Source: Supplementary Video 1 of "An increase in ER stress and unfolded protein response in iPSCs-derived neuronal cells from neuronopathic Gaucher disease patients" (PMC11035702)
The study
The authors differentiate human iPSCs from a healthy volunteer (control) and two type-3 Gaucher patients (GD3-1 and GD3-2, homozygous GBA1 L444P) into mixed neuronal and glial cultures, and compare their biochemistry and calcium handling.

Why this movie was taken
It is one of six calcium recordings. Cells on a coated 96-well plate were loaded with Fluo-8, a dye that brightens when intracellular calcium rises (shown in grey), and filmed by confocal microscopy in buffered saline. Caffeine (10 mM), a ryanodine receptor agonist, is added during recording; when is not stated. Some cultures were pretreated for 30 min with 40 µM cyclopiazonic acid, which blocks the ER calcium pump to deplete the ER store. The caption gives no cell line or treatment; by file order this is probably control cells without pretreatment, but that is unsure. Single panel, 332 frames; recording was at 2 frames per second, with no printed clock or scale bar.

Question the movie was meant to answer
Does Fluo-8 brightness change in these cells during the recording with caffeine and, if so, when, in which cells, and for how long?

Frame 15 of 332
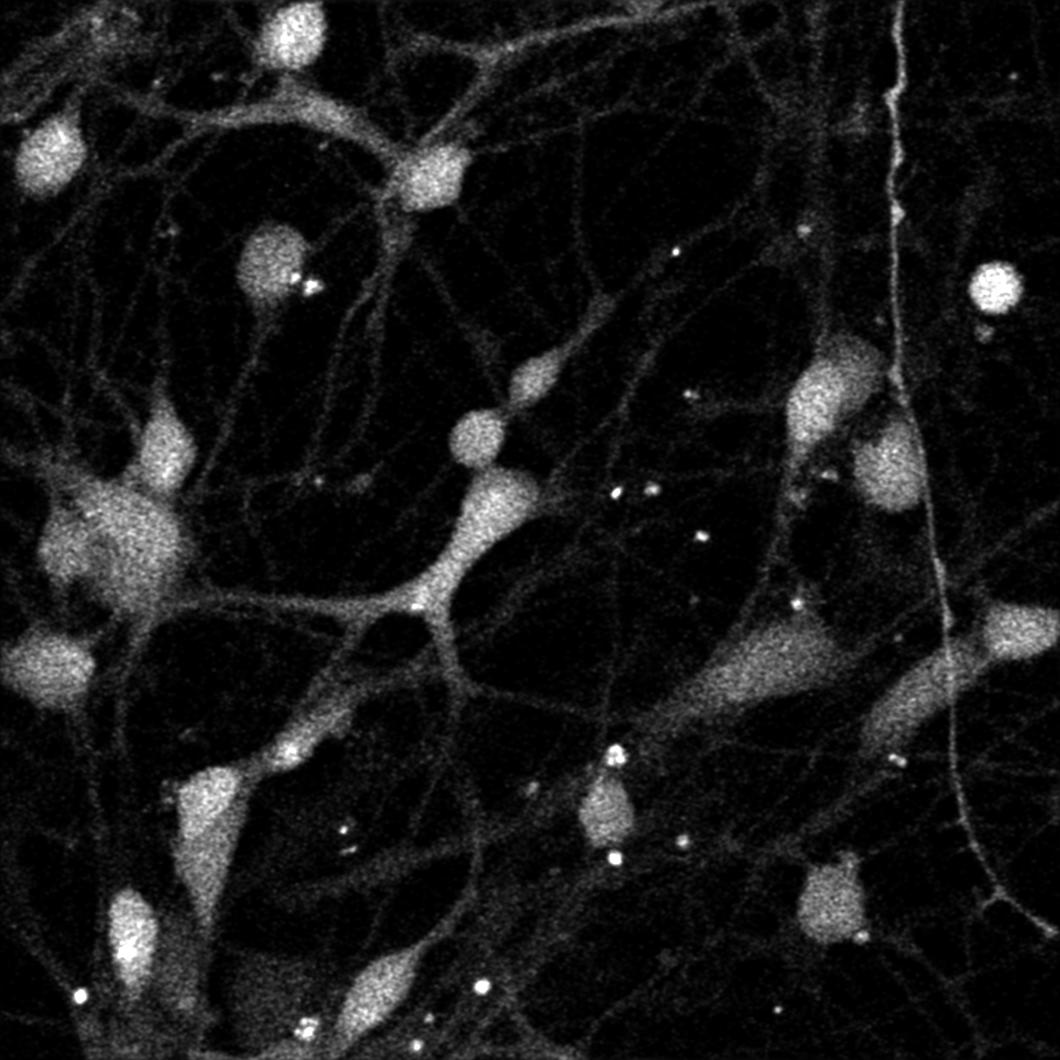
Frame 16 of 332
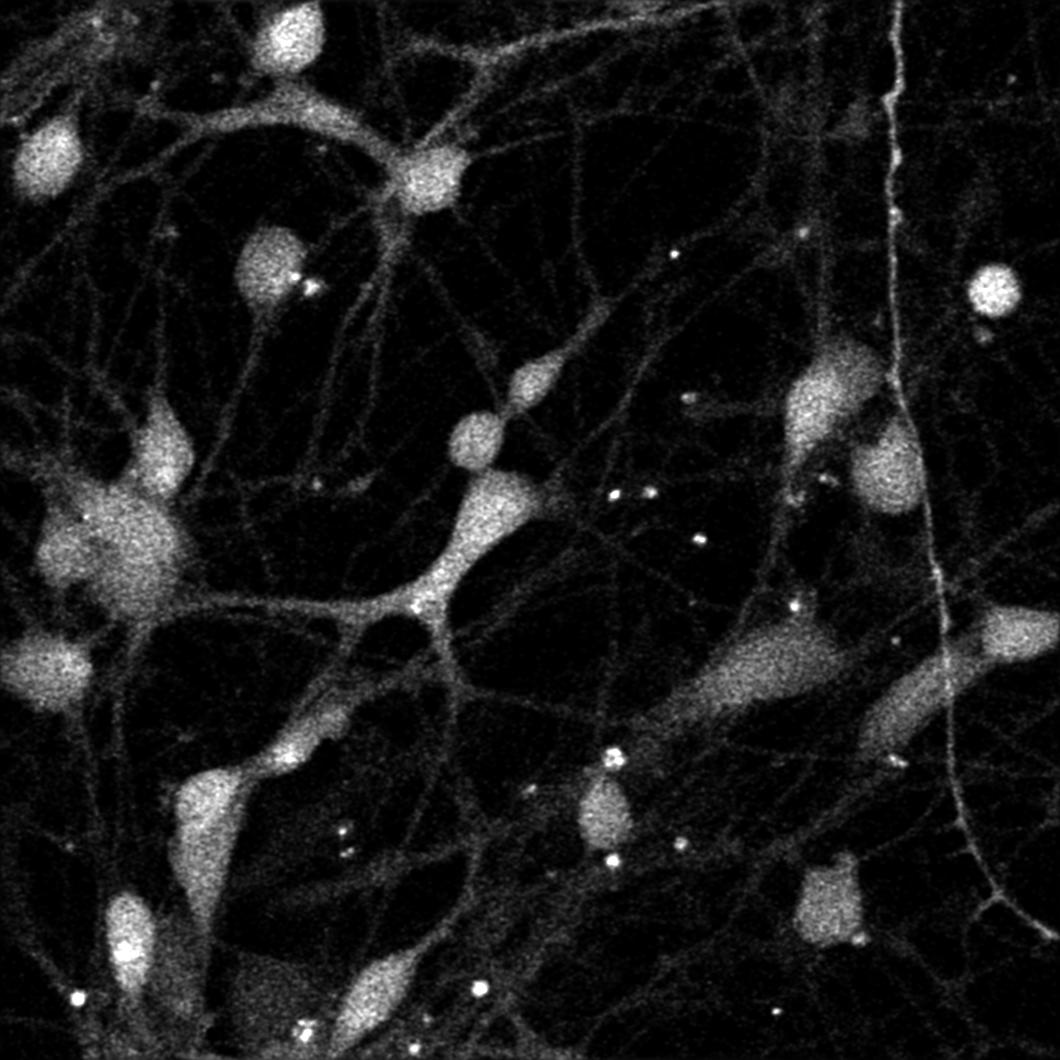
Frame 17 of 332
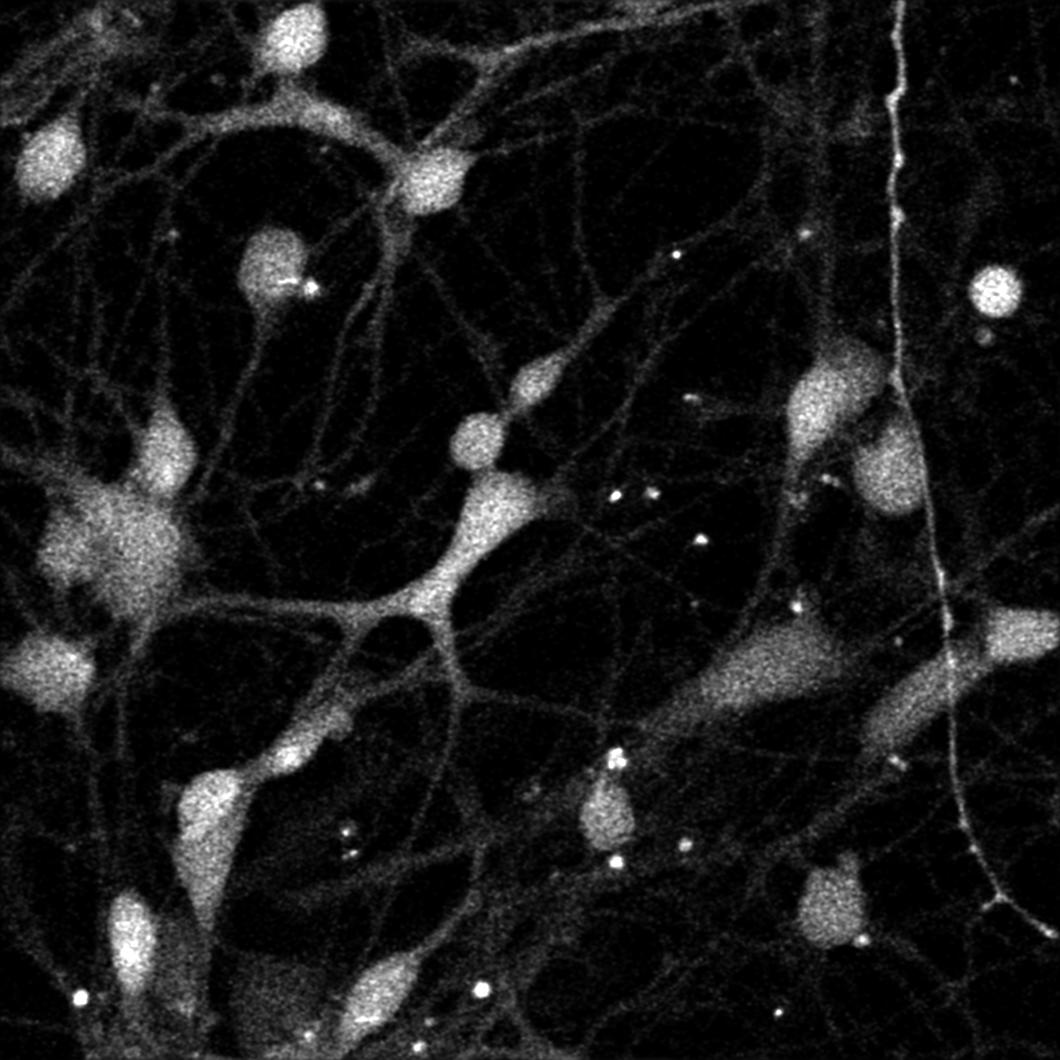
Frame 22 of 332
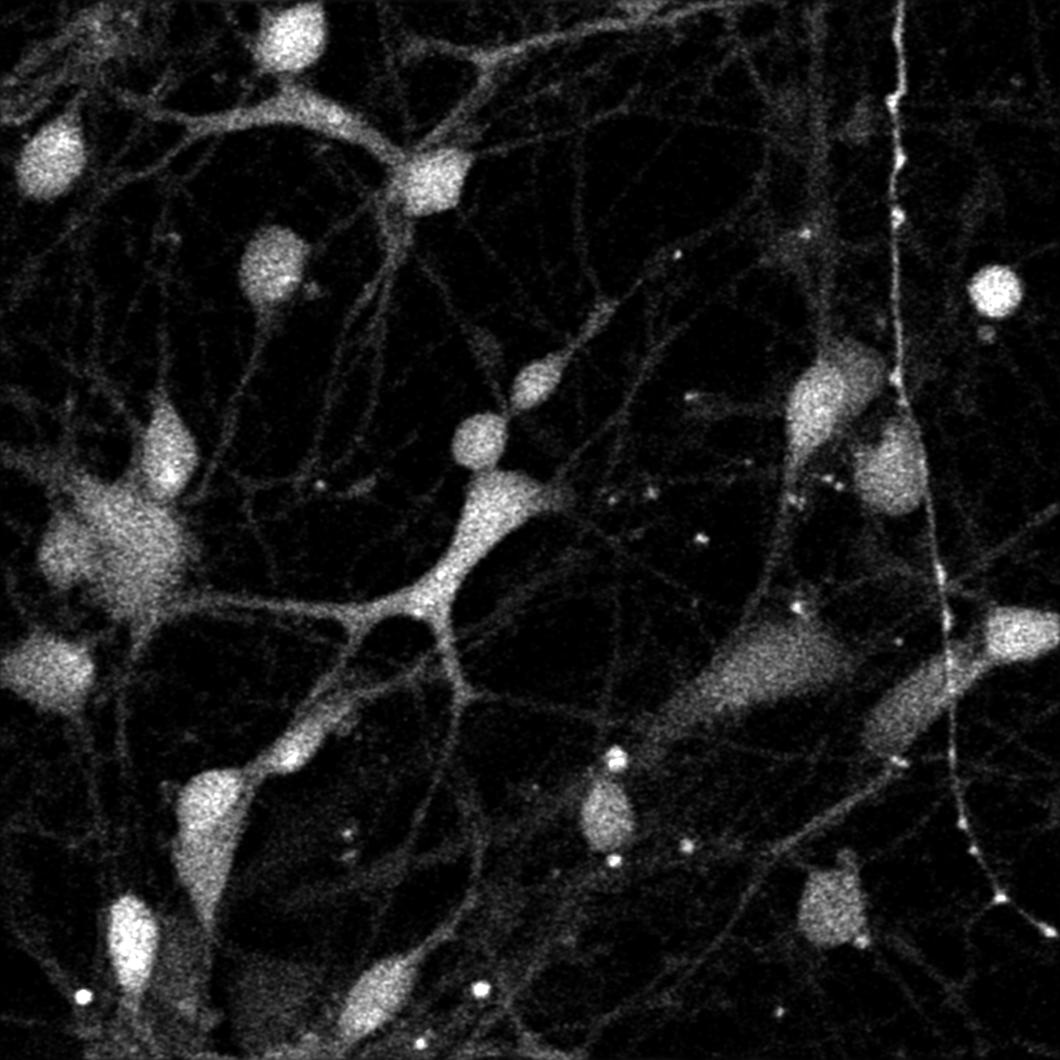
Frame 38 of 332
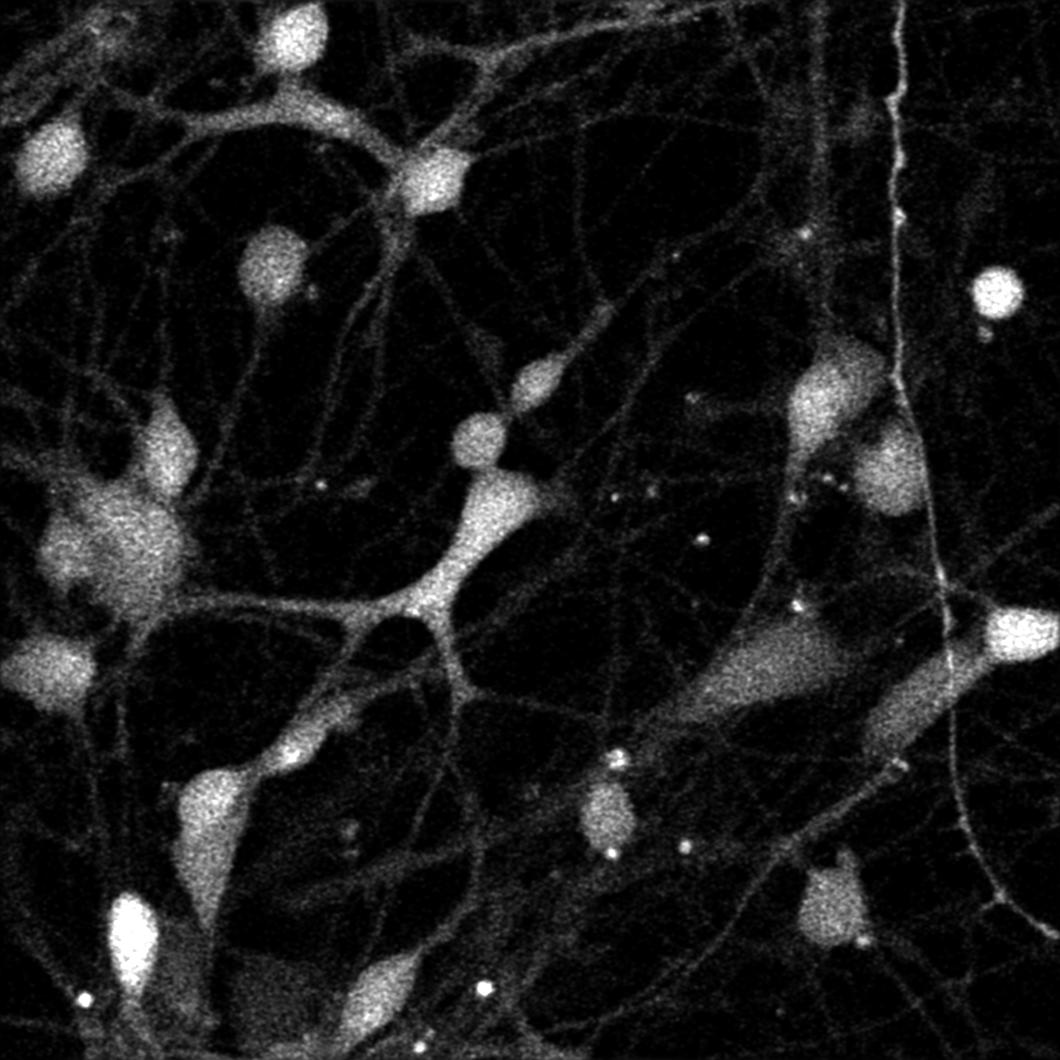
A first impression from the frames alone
Axonal swellings brighten and round up for about 15 s while the shaft between them stays level. The frames show local brightening up to twofold with compaction just after the jolt, relaxing by about 20-30 s. Mechanically induced varicosities are known but recover over many minutes, so this much faster reversal is not explained by that precedent. Local store release, brief mechanosensitive entry, or cytosol driven into beads that concentrate dye without a calcium change are all possible (inference).

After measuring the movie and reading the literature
Nerve fibres briefly bead when liquid is added
In four of six movies of human neuronal cultures, thin nerve fibres turned into rows of beads within seconds of liquid containing caffeine being added; in the one fibre where recovery was timed, the beads faded with a time constant of 4 to 5 seconds, and neighbouring side branches emptied and refilled, which fits a passing change of shape better than calcium release inside the beads.

The first reader described the movie well. At frames 14-17 the field jolts and debris leaves, which I take to be the liquid addition. All 12 measured swellings on one neurite then brighten. Distal beads peak at 1.8 times baseline at frame 21 and proximal ones at 1.35, fading with time constants of 3.8 to 4.9 s, while the distal shaft stays near 0.96. Clear narrowing was measured in only one of four beads.

No vehicle addition, volume dye, focal stack or channel block is available, so trigger and mechanism remain untested.

What tips the balance towards a shape change is beside the beads. Three of three side protrusions fall to 0.2-0.5 of their signal and return as the beads fade. Calcium release inside a bead would not empty its neighbour; movement of fluid would.

Beading follows the jolt in four of six movies, in five traced neurites. In two of the five, movies 3 and 6, the shaft empties while beads fill. Movie 3 is smooth again by eye near frame 60. Movie 6 matches the panel pretreated with cyclopiazonic acid, so in that neurite a full ER store was not needed.

Several results weigh against a simple account. Total signal in movie 1 rises 28%, and shaft loss is far too small to supply the beads; emptied surroundings cover perhaps a third to a half at three beads. Movie 3 also gains 37% early, and in movie 5 shafts rise with the beads. Movie 6 later loses half its signal, so focus or position is mixed in. All three untreated movies bead but only one of three treated ones, though the two negatives lack a suitable neurite. Added calcium entry or better optical capture is therefore possible.

The paper measures somata only. Its Fig. 4a control projection shows the beaded line without comment, and the supplements provided contain nothing on it.

The phenomenon is known: puffing plain Hank's buffer beads rodent axons within 5 s, with more than 20 min for half recovery, and membrane mechanics can pearl axons. What is left as new is recovery within seconds in one timed human neurite, and the exchange with three protrusions. A shorter stimulus may explain the speed. The practical lesson is that dye signals in thin neurites just after pipetting may report shape. I call it a new case of a known kind.

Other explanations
1. Store release confined to beads, as sole cause: 0.1. For: total rises 28% in movie 1; beading in 3 of 3 untreated against 1 of 3 cyclopiazonic acid movies, although the two negatives lack a suitable neurite. Against: the treated movie 6 neurite beads; 3 of 3 protrusions empty; bead calcium lasting about 10 s should spread into the shaft (inference).
2. Calcium entry through mechanosensitive channels, as contributor or cause of the beading: 0.35. For: excess signal in movies 1 and 3; TRPV4 model in the literature. Not tested.
3. Focus or height change: 0.1 as main cause, more as contributor. For: jolt, movie 6 signal loss, excess signal in movie 1. Against: protrusions shorten progressively towards beads; beads rise and decay after the field has settled; a smooth neurite becomes beaded and then smooth in movie 3. No focal stacks.
4. Motion, bleaching or registration artefact: under 0.02.
5. Osmotic or direct caffeine effect as the trigger: 0.3. Caffeine was added in HBSS; no vehicle control was found. Not separable from flow.

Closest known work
Nearest: PMC7886671 (opened), review of Gu et al. 2017: puffing drug-free Hank's buffer induces axonal varicosities within 5 s in cultured hippocampal neurons, first noticed in a perfusion control; more than 20 min for half recovery, partial (150 s puff in its Figure 3). Same: Hank's-type buffer, seconds onset, reversibility. Left as new: time constant 4-5 s in one human iPSC-derived neurite, and 3 side protrusions emptying and refilling.
PMC8785443 (opened): same assay in mouse cortical neurons with YFP, a calcium-insensitive label; onset about 5 s, slow incomplete recovery.
PMC11706780 (opened): membrane mechanics and osmolarity set axon pearling; cites osmotic pearling in axons. Differs: nanoscopic, steady state.
PMC4026785 (tried, could not be opened): reversible membrane pearling in live cells, known only from its title in a check.

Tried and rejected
Drift or registration artefact. Bleaching: slow fall of about 12% over the movie. Focus as sole cause. Tension by straightening: tortuosity falls slightly proximally (1.0206 to 1.0187) but rises distally (1.049 to 1.052), so not supported. Strict dye conservation in movie 1: failed. Disc sums beyond about 18 px: random-background scatter is 800 or more, so large-radius budgets are weak. Whole-field spot count: confounded by somatic calcium and focus, not relied upon. Automatic traces in movies 3, 5 and 6 stray in places, so ratios are approximate, and no trace was possible in movies 2 and 4.

